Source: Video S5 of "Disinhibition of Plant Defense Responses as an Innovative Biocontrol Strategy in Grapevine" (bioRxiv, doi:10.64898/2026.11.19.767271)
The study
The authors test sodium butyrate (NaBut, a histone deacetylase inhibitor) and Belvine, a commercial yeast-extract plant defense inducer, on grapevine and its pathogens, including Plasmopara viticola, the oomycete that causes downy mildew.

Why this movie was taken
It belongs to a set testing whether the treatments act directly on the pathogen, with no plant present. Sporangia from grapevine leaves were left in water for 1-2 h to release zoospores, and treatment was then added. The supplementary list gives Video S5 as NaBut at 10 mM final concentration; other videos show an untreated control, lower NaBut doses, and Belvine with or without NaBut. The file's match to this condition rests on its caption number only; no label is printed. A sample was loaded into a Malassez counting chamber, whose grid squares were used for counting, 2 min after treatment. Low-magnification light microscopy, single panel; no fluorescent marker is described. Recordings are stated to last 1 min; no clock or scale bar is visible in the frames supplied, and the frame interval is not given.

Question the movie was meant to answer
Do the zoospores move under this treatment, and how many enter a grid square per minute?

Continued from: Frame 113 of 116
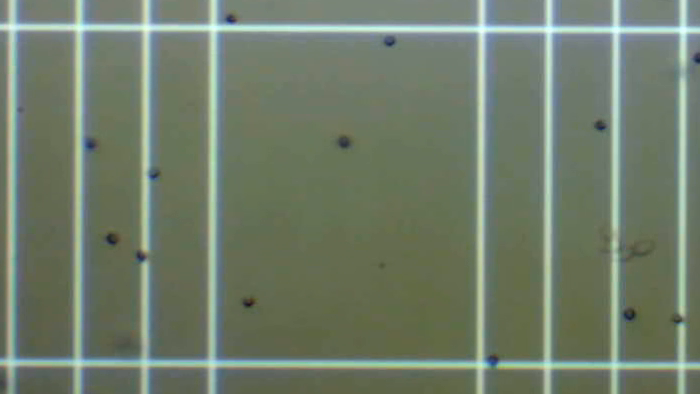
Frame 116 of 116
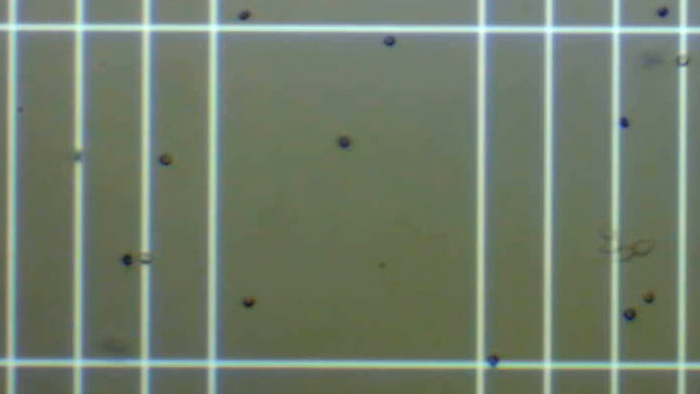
The recording ends with *P. viticola* zoospores still swimming in the listed 10 mM NaBut, though both members of the formerly joined pair slow again. The climbing one covers about 14 µm, nearly all in two steps, then scarcely moves short of the counting square; the other shifts about 4 µm and stalls on its grid line. The recovery I reported last time was therefore temporary. Turning or glass contact still fits, but early encystment or a drug effect cannot be excluded.

The cell that arced inward closes on the stalled one, to about 13 µm between centres, so their contact is unresolved. Most swimmers shorten their last step, probably from uneven timing, yet one just above the square speeds up without entering. Beyond the empty sporangia, another covers about 27 µm.

The square ends with only its non-swimming cells. The trio's middle member has crept about 16 µm since the start, while the two sharp ones have not shifted, so it is probably suspended rather than stuck. This movie shows that motility persists over the recording; whether NaBut reduced it, or stopped these cells, needs the untreated control.

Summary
*Plasmopara viticola* spreads through wall-less zoospores, released from sporangia, that swim with two flagella before encysting. Emptied sporangia beside the counting square suggest release had already occurred. Times below assume 116 frames evenly span the stated minute, which is unconfirmed and doubtful because swimmers' step lengths rise and fall together, as uneven timing would produce.

From the start (frames 1-24, 0-12 s), zoospores swam on divergent paths, the fastest covering 40-50 µm per five frames. Between frames 33 and 67 (17-34 s), several slowed, hooked or stalled, then resumed swimming. The slowest cell looped across the side line until it regained pace by frame 88 (45 s). Two zoospores touched from frame 100 to 104 (51-54 s), parted by frame 105 and later slowed again. Fast swimmers still covered 63-91 µm per nine frames late on.

Five non-swimming cells were present throughout. My "fixed" label holds for two sharp ones. The trio's middle member, the lower-corner cell and the cell below the empty sporangia drifted about 10-16 µm over the movie and sharpened.

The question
Yes, zoospores move in the listed 10 mM NaBut, from about 2 min after treatment to the end of the recording. The movie answers this clearly (frames 6, 19, 33, 74, 97, 111).

It answers the entry count only partly. I find roughly nine crossings into the square (by frames 6, 9, 14, 38, 47, 55, 67, 74 and 97). Those by 9 and 38 are one cell, and probably the one at 55 too, while the slow line-crosser adds ambiguous repeats. Distinct entrants number about seven. Neither figure is a secure rate per minute without a clock.

This movie alone cannot show whether NaBut reduced swimming. In the companion control (Video S1), tracked the same way, swimmers covered a median of about 50 µm per five frames, with 2% of stretches under 20 µm and no stationary cell that I could find. Here the median was about 38 µm, with 26% under 20 µm even after leaving out the non-swimming cells I could track. The 1 and 5 mM movies gave about 50 µm. A partial effect at 10 mM is therefore plausible, but each dose is one field, frame timing is unverified, and the dose itself rests on caption number.

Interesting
1. Three non-swimming cells drift the same way while sharpening; two sharp ones barely move. The drifters are probably passive cells settling in weak flow, the others stuck to glass. I am confident of the drift, less so of settling. Focus stacks, wall and viability stains, and replicate controls would separate cysts from immobilised or dead cells.

2. Individual zoospores stall or turn tightly, then recover (frames 24, 47, 59, 80, 88). This could reflect flagellar reorientation, glass contact or a mild drug effect; in other work, an ion-carrying antibiotic made *P. viticola* zoospores slow and circle tightly before stopping for good, while untreated ones swam almost straight (PMC5114239). Reversibility is clear in several cells here; the cause is not. High-speed flagellar imaging, deeper chambers and a dose series could distinguish these.

3. Followed encounters mostly ended without attachment, including the pair that stayed joined for about five frames (100-104). Aggregation or attachment may be weak here, or NaBut may impair it; chance contact suffices, and the final near-contact is unresolved. I am fairly sure of the partings and unsure of their meaning. Contact durations could be compared across doses, with density-matched controls and longer recordings.

